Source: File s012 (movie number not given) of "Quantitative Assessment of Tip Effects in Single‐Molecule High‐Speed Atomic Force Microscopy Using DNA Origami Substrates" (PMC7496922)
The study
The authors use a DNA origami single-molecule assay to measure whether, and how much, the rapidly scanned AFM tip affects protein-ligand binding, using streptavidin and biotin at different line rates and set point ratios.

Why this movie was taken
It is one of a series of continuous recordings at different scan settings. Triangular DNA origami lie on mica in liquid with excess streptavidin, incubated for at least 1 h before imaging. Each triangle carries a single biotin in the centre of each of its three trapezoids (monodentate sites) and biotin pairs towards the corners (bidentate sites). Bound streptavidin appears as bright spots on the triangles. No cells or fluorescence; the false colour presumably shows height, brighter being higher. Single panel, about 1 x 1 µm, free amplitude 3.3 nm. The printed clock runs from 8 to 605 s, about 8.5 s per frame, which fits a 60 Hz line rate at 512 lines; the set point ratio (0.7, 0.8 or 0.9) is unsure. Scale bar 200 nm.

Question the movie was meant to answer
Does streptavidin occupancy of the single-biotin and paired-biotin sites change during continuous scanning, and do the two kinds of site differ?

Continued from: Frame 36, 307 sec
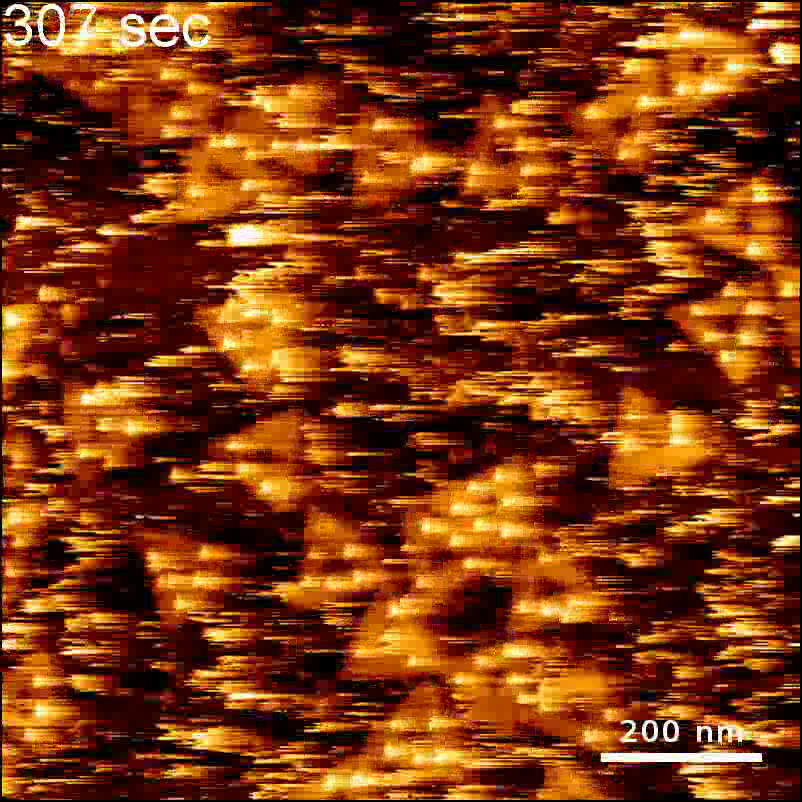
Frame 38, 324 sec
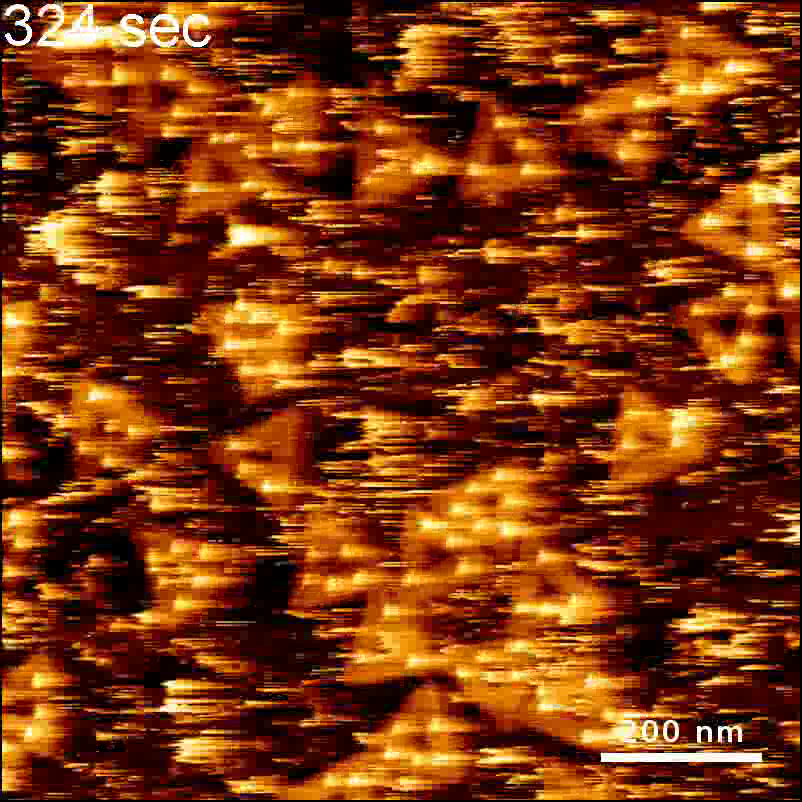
Streptavidin on the origami again outlasts the loose protein around it. As the left-pointing triangle's lower corner clears of surrounding streaks, a compact spot remains there at 324 sec. This strengthens the case for site-bound protein, perhaps a refilled biotin, while its opposite side stays smooth. The right-hand isolated triangle keeps its left and right-corner signals, with no clear spot on its lower side.

The dark gap beneath the crowded central triangle narrows at 315 sec and is largely filled by 324 sec, as a band of DNA height returns along that side. Transient lifting or poor tracking now fits better than the lasting displacement I left open, although loose protein may fill part of the gap. The triangle below the fixed aggregate regains a clean outline at 315 sec, confirming that its cover was transient, before its lower half blurs again.

On bare mica, a tall clump appears left of the fixed aggregate at 324 sec, and a streaky column forms beside the left-pointing triangle, probably weakly adsorbed streptavidin gathering or being dragged.

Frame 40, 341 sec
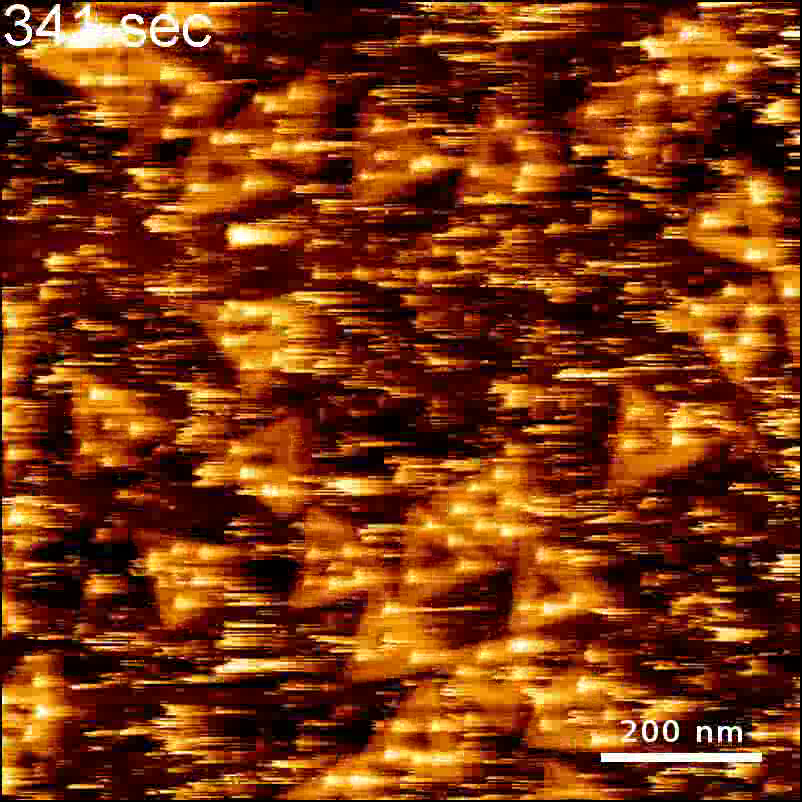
Streptavidin on the origami holds its sites through two more scans while the loose pool turns over almost completely. The tall clump left of the fixed aggregate and the streaky column beside the left-pointing triangle are both gone by the next scan, and a new patch between two left-hand triangles lasts only one scan. The left-pointing triangle keeps its compact lower-corner spot throughout, at a paired position, so a refilled paired site is now the better reading. On the right-hand isolated triangle, the tall signal toward the right corner flickers in height from scan to scan, but the paired-site spot and the object on the edge above it both remain. Its lower side stays unfilled.

The gap beneath the crowded central triangle is dark again by 341 sec, so loose protein probably supplied much of the filling I read as returning DNA at 324 sec. Just below that cluster, the origami's long diagonal edge gives way to a steeper outline in the last scan. The DNA may have turned locally there, but one scan cannot exclude cover by protein.

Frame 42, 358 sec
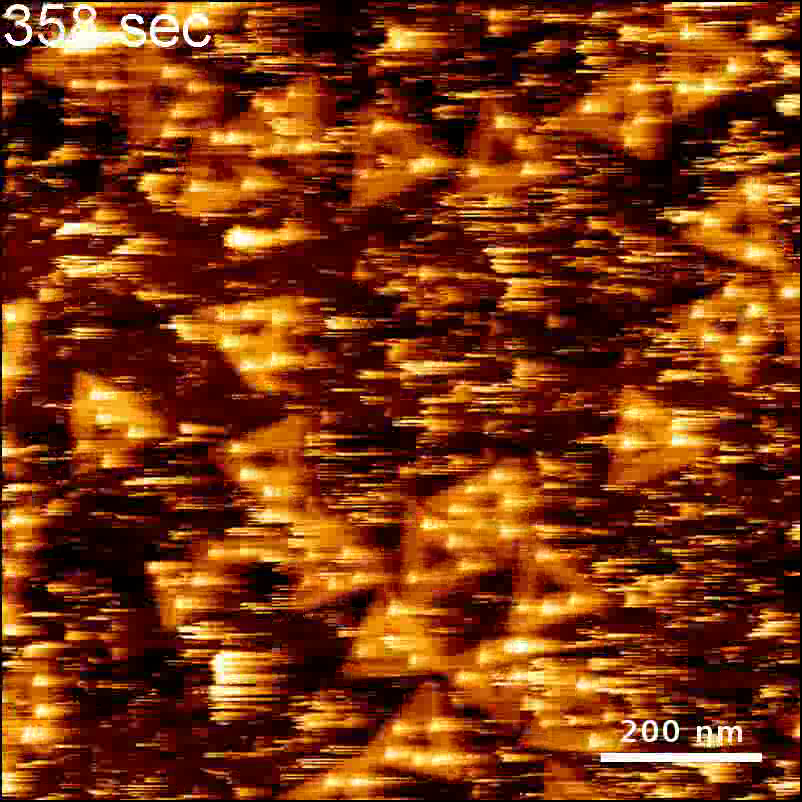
The lower-left origami starts to come loose. Through 349 sec it sits where it began; at 358 sec its lower left part is still imaged there, but its upper edge and spots lie tens of nanometres nearer its right-hand neighbour. Height is recorded line by line, so a sheet that slid during the scan would look split like this. Some cation bridges to mica probably gave way. The loose pool builds its tallest recent clump just below it, with a sharp left edge and rightward streaks where the tip may lose contact behind a tall object; this clump could have pushed on the sheet, but nothing shows that it did. Elsewhere, streaky material closes the space between the left-pointing triangle and the one beneath it, more likely adsorbed protein than moving DNA, since both keep their poses.

Bound streptavidin again outlives the loose pool. The left-pointing triangle keeps its lower-corner spot. Streaks obscure the right corner of the right-hand isolated triangle at 349 sec, but its spot is back at 358 sec, and its lower side remains unfilled.

Below the crowded cluster, the long diagonal edge returns at 349 sec, so protein cover or poor tracking explains its steeper outline better than turning DNA. The dark gap above it persists.

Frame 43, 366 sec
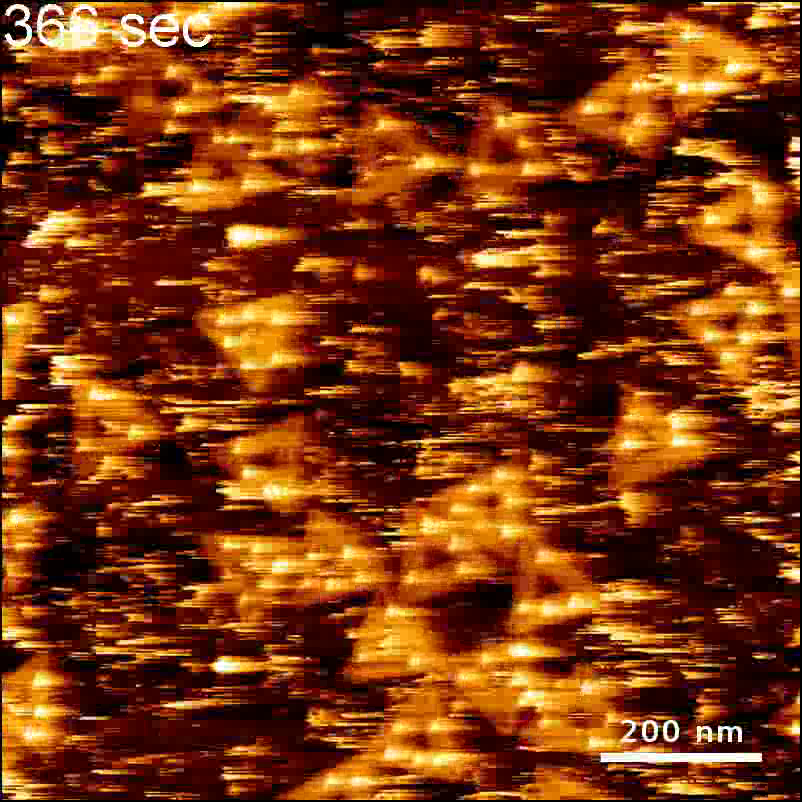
The lower-left origami has slipped on the mica, the largest DNA displacement so far. Its centre now lies roughly 85–90 nm nearer its right-hand neighbour with little change of orientation, completing the move that split its image at 358 sec, and the dark space between them is filled with material at DNA height, while nearby triangles keep their poses. The sheet probably lost some of its cation bridges to mica and slid against, or partly over, its neighbour. Tip drag could have driven this, since the slip runs nearly along the fast-scan axis, perhaps helped by the tall clump just below, which has shrunk to one compact object. Adsorbed protein could fill the space, but would not easily explain the vanished left part of the origami. Several compact spots appear at matching places on the displaced sheet, so its bound streptavidin seems to have travelled with the DNA.

Bound streptavidin shows no clear loss elsewhere. The streaky bridge beneath the left-pointing triangle has cleared, confirming loose protein, and its lower-corner spot remains. The right-hand isolated triangle keeps its left and right spots, with its lower side still unfilled.

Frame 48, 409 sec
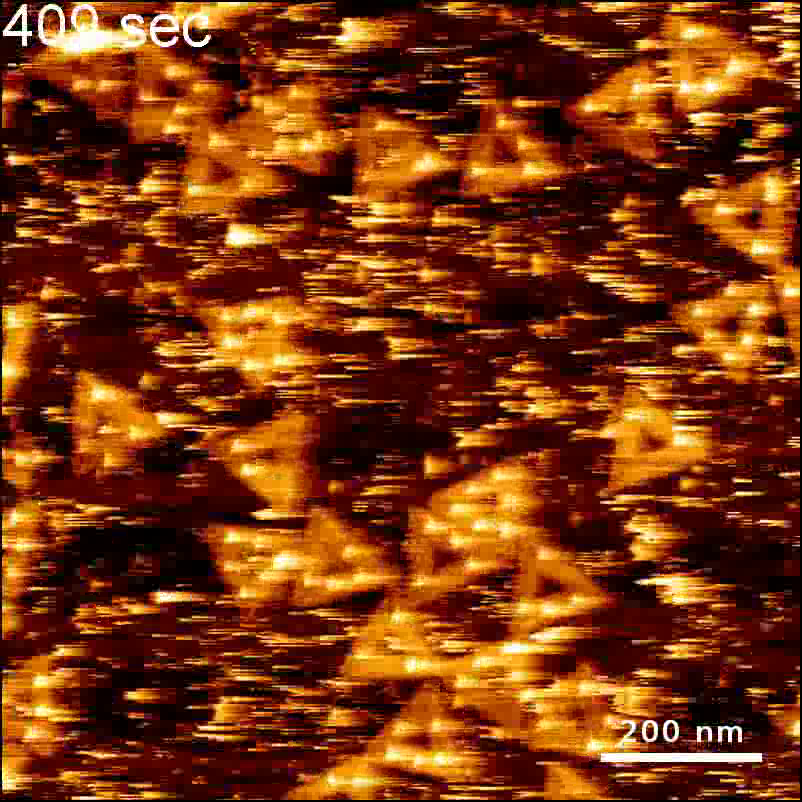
The lower-left origami keeps its new pose through all five new scans, so the step at 366 sec was a lasting displacement rather than protein cover. By 409 sec both it and its right-hand neighbour are clearly outlined, pressed together or partly overlapping. The neighbour's left mid-side spot, next to the contact, is missing from about 375 sec; the arriving sheet may have displaced that streptavidin or simply hidden it. The tall object beneath has dispersed.

Streptavidin leaves two more sites. On the right-hand isolated triangle, the left mid-side spot, steady since the start, fades after 383 sec and is not distinct from 392 sec on, while the right-corner signal remains and the lower side stays unfilled around a clear central opening. On the left-pointing triangle, the refilled lower-corner spot is gone at 409 sec, although signal there was still strong at 400 sec. A single and a refilled paired site have thus emptied close together in time, which neither proves nor excludes the tip as cause.

Beneath the crowded central triangle, the dark gap seen through 375 sec becomes shallower and streaked from 383 sec, probably as loose protein enters. Fresh clumps also form below the right-hand triangle, so the free pool keeps turning over.

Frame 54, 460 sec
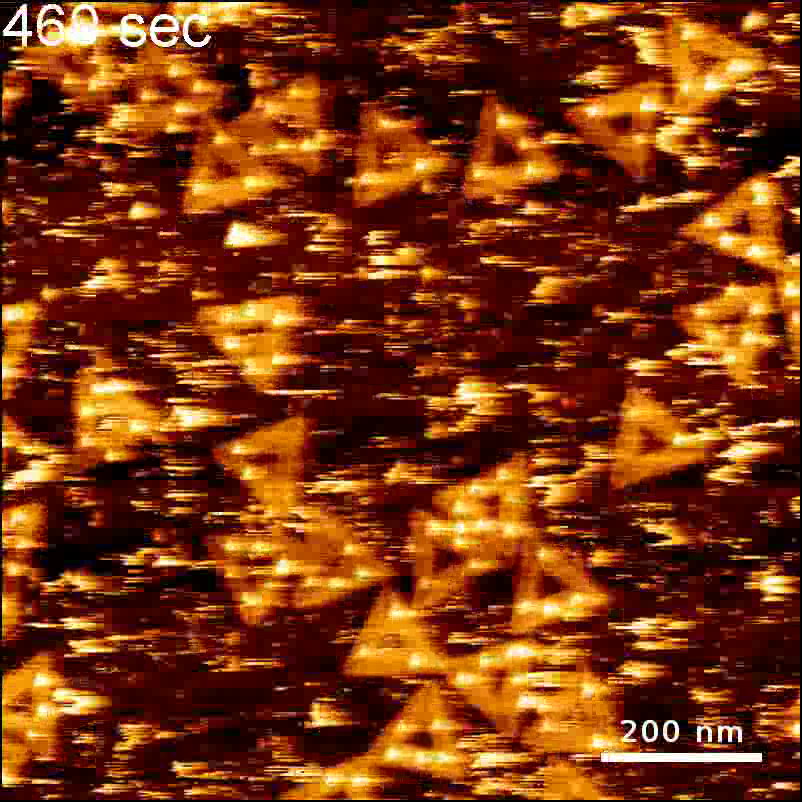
A single site gains streptavidin for the first time in a clear position: on the left-hand, right-pointing triangle above the lower-left origami, a compact spot appears mid-side on its left at 452 sec and is there again at 460 sec, where none had shown. New binding from the free pool is therefore possible even at one biotin. On the right-hand isolated triangle the left mid-side site stays empty, and the object on the DNA edge above its right corner is gone from 417 sec, so only the corner spot remains bright. That object sat at no expected biotin, so it was probably nonspecifically held. The left-pointing triangle's lower corner stays empty.

The DNA is only locally firm. The slipped lower-left origami keeps its place against its neighbour, but the left partner of the upper-right pair turns by more than 10° at 460 sec, opening its gap to the other triangle, probably as cation bridges let go. In the central cluster, the gap clears to bare mica between well-defined DNA sides, so the streaks filling it were loose protein. Clumps elsewhere appear and disperse between scans, while the tall upper-left aggregate stays fixed.

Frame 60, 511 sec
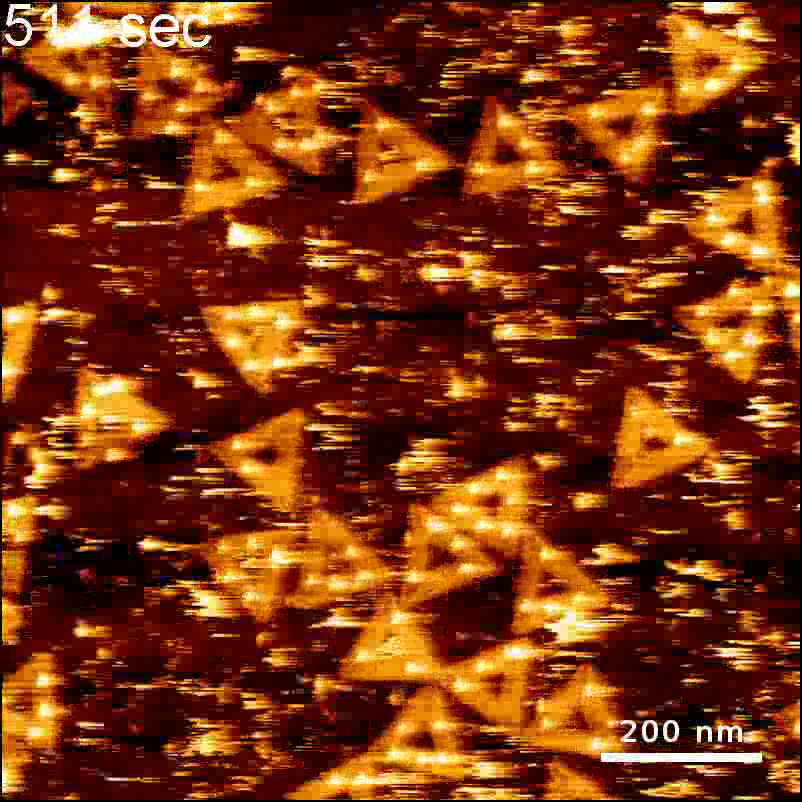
Streptavidin sites keep their state through six scans while parts of the DNA turn. The right-hand isolated triangle shows no distinct spot on its left or lower side, both single sites, while its right-corner paired spot recurs and the DNA stays sharply outlined. The left-pointing triangle's two base corners stay empty. The newly filled mid-side spot on the left-hand, right-pointing triangle persists throughout, which makes true binding there likely.

The left partner of the upper-right pair turns further, to about 15° from its starting pose, with its top side nearly level. The slipped lower-left origami also begins to turn, by roughly 15° at 511 sec, while staying against its neighbour. Both sheets probably remain held by some cation bridges and pivot on them. In the central cluster, the overlapping origami is clearer from 494 sec. By 511 sec its three sides enclose a small opening, with bare mica below, so the dark gap is probably space between neighbouring sheets rather than damaged DNA.

Loose protein still turns over between scans: a bright clump covers the base of the triangle right of the gap only at 511 sec, while the two crowded lower-right triangles have emerged as separate outlines.

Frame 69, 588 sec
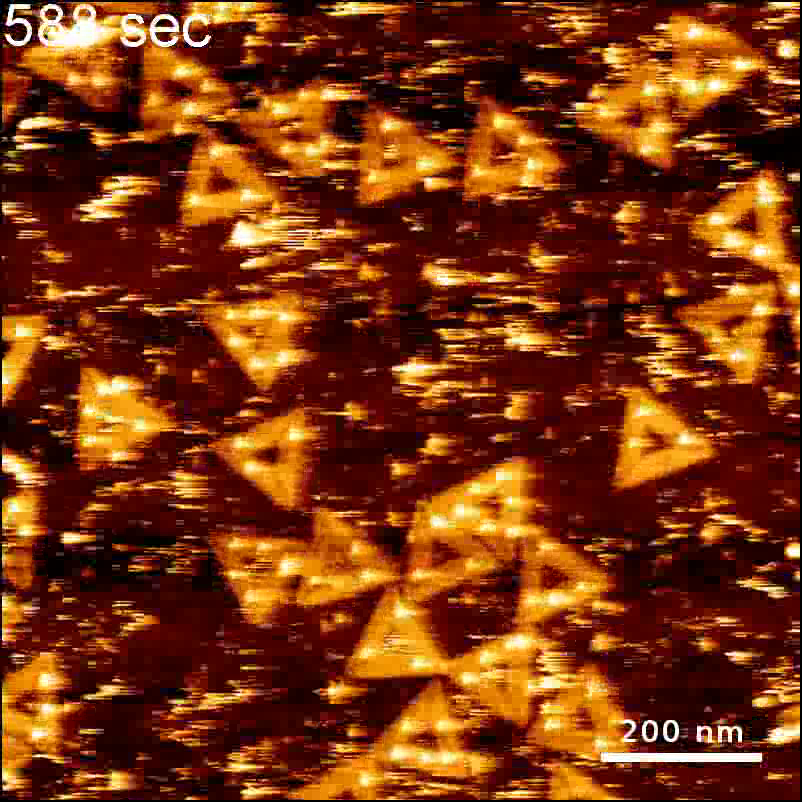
Two emptied sites refill on otherwise stable origami. The right-hand isolated triangle regains a compact spot mid-side on its left at 537 sec and the left-pointing triangle regains its upper base-corner spot at 545 sec; both last through 588 sec. The first is a single site and the second a paired one, so rebinding from the free pool is the likely cause at both. The right-hand triangle's lower side stays empty.

Several sheets move. The slipped lower-left origami stays turned through 545 sec, then swings back at 554 sec. The left partner of the upper-right pair holds its turned pose through 537 sec and swings back toward its neighbour at 545 sec, ending closer to it by 588 sec. At the upper left, two overlapping triangles separate between 520 and 528 sec, as the lower one shifts by roughly 10 nm, and the triangle right of the central gap creeps downward by a similar distance. Local release and re-forming of cation bridges is probable; tip drag could assist.

The clump on the base beside the central gap clears by 520 sec, confirming loose protein. A patch beneath the upper-middle triangles instead recurs at one place, so some mica-bound protein is longer-lived.

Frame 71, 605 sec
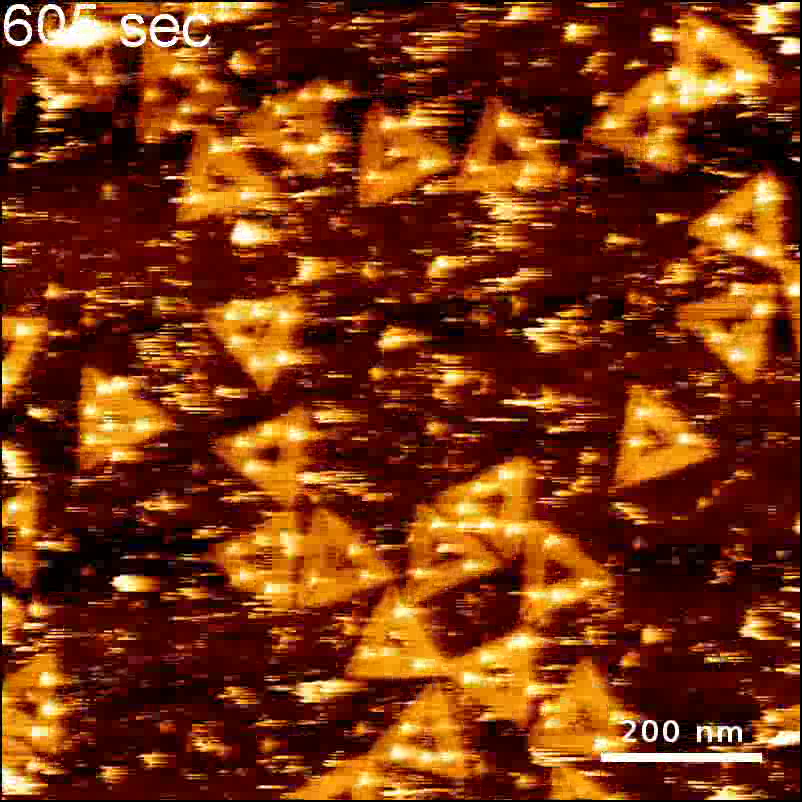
The slipped lower-left origami breaks loose again, this time by turning. It still points downward at 597 sec, but by 605 sec it points left, roughly 30° round, with one side lying flush against its neighbour's. Enough cation bridges to mica probably opened within one scan for the sheet to pivot and pack against the adjacent DNA. Tip drag may have helped, but this pose rests on the last scan alone. The left partner of the upper-right pair turns by about 10° more and stays close to its neighbour in both scans, with both openings traceable, so that sheet too is still pivoting.

Streptavidin remains on nearly all paired sites but on few single ones: at the end about 27 of 30 countable corners are filled, and about 7 of 30 mid-side positions. The two recent refills, on the right-hand isolated triangle's left side and the left-pointing triangle's upper base corner, both persist. The right-hand triangle's lower side stays empty, and the neighbour of the lower-left origami no longer shows its lower mid-side spot. Loose protein gathers beneath the right upper-middle triangle and clears from the crowded lower-right one, so biotin binding still outlasts weak adsorption.

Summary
Each triangular DNA origami presents biotins at fixed positions. Streptavidin grips them by one pocket at mid-side (single) sites or two at corner (paired) sites, while cation bridges probably hold the DNA to mica. Loosely adsorbed streptavidin around the triangles is a possible refill pool.

On ten triangles clear enough to count, 29 of 30 corner sites and 14 of 30 mid-side sites were filled at 8 sec. Five mid-side spots vanished between 59 and 102 sec. Five corner spots vanished between 127 and about 170 sec, leaving 24 at 196 sec; most of these later refilled. At 605 sec about 27 corner and 7 mid-side sites were filled. Loose protein turned over much faster: large clumps present at 298 sec were gone at 307 sec.

The DNA was locally mobile. The lower-central triangle turned by about 20° by 170 sec, returned by 196 sec and turned again by 230 sec. The lower-left origami slid about 85–90 nm between 349 and 366 sec, rocked by 15° around 511–545 sec and pivoted by 30° at 605 sec. The left partner of the upper-right pair turned back and forth several times, and an upper-left pair separated at about 520–528 sec.

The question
The movie answers this largely. Occupancy changes, and the two kinds of site differ. Of 14 single sites filled at the start, 9 lost their spot at some time and one of those refilled; one further single site gained protein at 452 sec. Of 29 filled paired sites, 5 lost their spot and 4 refilled, one of which emptied again at 409 sec. Valency was inferred from position on the triangle; the right-hand isolated triangle shows the mirror-image pattern, and a few sites could be hidden by clutter or a neighbour. In other work with faster scanning, one-biotin sites lost about 40% of occupancy and two-biotin sites at most 10% (PMC11475364), the same ranking.

The cause is not settled by this movie alone. In a companion recording at about 51 sec per frame, the same automatic count fell only from about 85 to 78% at mid-side sites over ten minutes, against 72 to 42% here, with corners near 95% in both. That favours a tip effect, but set points are unknown and starting occupancy differs.

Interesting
1. Emptied single sites rarely refilled despite excess protein (one of nine), whereas four of five emptied paired sites did. Continued tip impacts may remove one-pocket binders soon after they land, or the biotin strand may have been pulled out. The numbers are small. Pausing the scan for minutes would let the first kind refill but not the second; a fluorescent label on the biotin strand would test its loss.

2. Origami rocked between recurring poses, some more than once, so cation bridges seem to open and re-form while neighbours or remaining bridges limit the movement. The large slip ran nearly along the fast-scan axis, which suggests tip drag, but slower companion recordings also show triangles turning. Rotating the scan direction and varying magnesium would separate these. I am confident of the motion, not its cause.

3. Protein on mica had several lifetimes: many clumps lasted one scan, a patch below the upper-middle triangles recurred from 511 to 588 sec, and a tall aggregate stayed throughout. This could reflect differing anchorage or aggregation; the difference is clear, its cause is not. Biotin-blocked streptavidin and varied salt would test it.

